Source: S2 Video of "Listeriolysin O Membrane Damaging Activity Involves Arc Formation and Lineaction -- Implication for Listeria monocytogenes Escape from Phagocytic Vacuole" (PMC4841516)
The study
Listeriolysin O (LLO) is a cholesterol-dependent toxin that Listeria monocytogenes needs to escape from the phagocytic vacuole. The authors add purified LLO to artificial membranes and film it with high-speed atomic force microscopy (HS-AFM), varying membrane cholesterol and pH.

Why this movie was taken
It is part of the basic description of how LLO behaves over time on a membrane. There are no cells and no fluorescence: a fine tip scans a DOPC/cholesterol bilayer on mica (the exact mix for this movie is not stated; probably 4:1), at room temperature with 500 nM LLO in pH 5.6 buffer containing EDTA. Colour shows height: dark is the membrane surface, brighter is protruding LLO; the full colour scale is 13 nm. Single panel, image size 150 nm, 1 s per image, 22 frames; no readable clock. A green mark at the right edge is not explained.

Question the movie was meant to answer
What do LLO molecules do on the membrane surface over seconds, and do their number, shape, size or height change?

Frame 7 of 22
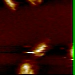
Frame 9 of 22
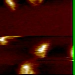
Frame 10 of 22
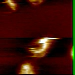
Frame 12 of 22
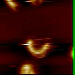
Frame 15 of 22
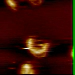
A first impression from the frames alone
A short oligomer becomes an arc about twice as long in one step as a nearby particle vanishes. Seen: in frame 9 a tall particle lies at the left border while the central ridge is still short (about 30 nm). In frame 10 the particle is gone and the central object is a longer curved arc with a very tall piece at its upper end. From frames 11-12 it is one arc of about 55-60 nm, and it stays that long to frame 22. Inference: a preformed mobile piece docked and joined, so LLO can lengthen by coalescence as well as by monomer addition. Background: arc fusion is reported for LLO (PMC5381700) and occasional merging for perfringolysin (PMC10086847). The path and bond were not seen, and the visitor was cut by the border, so its length is unknown. Unrelated departure and landing remain possible.

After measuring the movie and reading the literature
A toxin arc suddenly doubles its length
In one event, a short cluster of the Listeria toxin becomes a curved arc more than twice as long between two consecutive movie images, just after a separate piece showed up at the edge of the view; this fits a ready-made piece docking, but no docking was seen and ten seconds of film may be missing nearby.

Listeriolysin O assembles on membranes into incomplete rings. The source paper describes one arc growing at about 5 nm per second, roughly two subunits per second, and stalling near 50 nm. The first reader saw instead that the arc lengthens in one frame, just after a particle appears at the left border.

The pixels show that sequence, once. For nine frames the central object is a ridge of about 22-27 nm with no growth trend (one streaked frame apart). In frames 10 to 22 it is an arc of about 58-64 nm. Area and volume rise together and stay up, so it did not merely change shape. The particle is present only in frame 9, and its visible part is comparable with the lasting gain. Neighbours and background do not change at that step.

What went against the reading comes next. Timing: panels labelled 1 and 6 s are movie frames 1 and 6, but 20, 22, 31 and 32 s are frames 10, 12, 21 and 22. Taken literally, ten seconds are missing between frames 6 and 10. The paper's plot still jumps from about 23.5 to 52 nm between neighbouring points, but it may count frames. I could not decide. Identity: nobody saw the particle travel or bind. In S3 none of four sudden gains had a visitor in the preceding frame, and in the two clear ones the new piece lies beside or opposite the old arc, not end-on.

What supports it: those two S3 gains (480 to 928 and 864 to 1296 nm2) are lasting and happen within a frame, so ready-made pieces do join oligomers in this preparation. That is inference for the main movie, observation for S3, where the paper itself reports annealing.

I favour docking of a preformed piece (about 60%), with the frame-9 particle as that piece at about 30%. Ordinary growth hidden in missing frames is the strongest rival (about 30%).

The kind of event is known. Perfringolysin complexes merge with summed stoichiometry, LLO arcs coalesce in slower AFM, streptolysin arcs join under HS-AFM; suilysin is argued to grow by monomers. What is left is modest: one possible LLO prepore example, and the point that the plotted rise of this arc is mostly one jump, which the passages read do not discuss. Time-stamped original recordings would show whether it took one second or eleven.

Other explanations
1. Addition of monomers or small oligomers during missing frames (about 30%). For: Fig 2a labels imply 10 missing seconds between frames 6 and 10; about 35 nm in 10-11 s is about 3 nm/s, near the paper's 5 nm/s. Against: Fig 2b has the jump between adjacent points, but it inherits the gap if its axis counts movie frames. Not excluded.
2. A piece came from solution or elsewhere and the visitor left independently (about 30%, inside the 60% docking total). For: S3 gains without a visitor. Against: coincidence about 1 in 21.
3. A compact double strand opened into a longer arc (about 7%). For: a fainter second strand under the ridge in frames 6-7. Against: area and volume also rise and stay up.
4. Scan artefact, tip change or display rescaling (about 3%). For: the very tall piece and streaks in frame 10 are partly tip interaction. Against: arc persists 13 frames; background and neighbours unchanged at frames 9-10.

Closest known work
Nearest: PMC10086847 (opened): perfringolysin O complexes merge during assembly, 30 events in more than 500 tracked complexes, product stoichiometry matching the sum (medians 26 to 58). Same kind of event in a sister toxin with mass accounting; lacks shape and LLO.
PMC5381700 (opened): LLO arcs coalesce and fuse into irregular or double pores in time-lapse AFM. Same toxin; differs in being inserted pores and slow imaging.
PMC4841516 (source, opened): same movie; plots the jump and reports annealing of neighbouring arcs, without calling the jump docking.
PMC9884259 (opened): streptolysin O by HS-AFM; small pore-state arcs or rings diffuse and bind to form a ring after wash. Same method; pore state, other toxin.
PMC4381977 (opened): suilysin prepores are mobile but growth is argued to be by monomers or very small oligomers; against the reading for suilysin.
PMC9457685 (abstract only): perfringolysin O grows from a dimer as an irreversible oligomer.
Left as new: one possible LLO prepore example of joining into a single mature-length arc, and the point that the paper's plotted rise is mostly one jump.

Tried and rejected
Splice test at frames 9-10 by neighbour drift and similarity: neither shows nor excludes one. Offset 0 or 10 s against Fig 2b: indecisive. Visitor before S3 gains: none in the preceding frame, even with a looser detector; the only blobs within three frames were a 3-row streak three frames before the frame-470 gain and a one-row streak before frame 76. The strict detector needs at least 12 px and 4 rows, so it misses fast smeared particles. The census also returned a drifting gain near S3 frames 405-406 (156 and 108 nm2 in a single interval, not sharp), and the S3 gain at 470 coincides with a background rise (0.85 to 1.12), so neither is counted as clear. S3 also has sudden losses (for example frame 505), so area jumps alone do not prove docking. S4 area numbers were not used because display scale changes there.

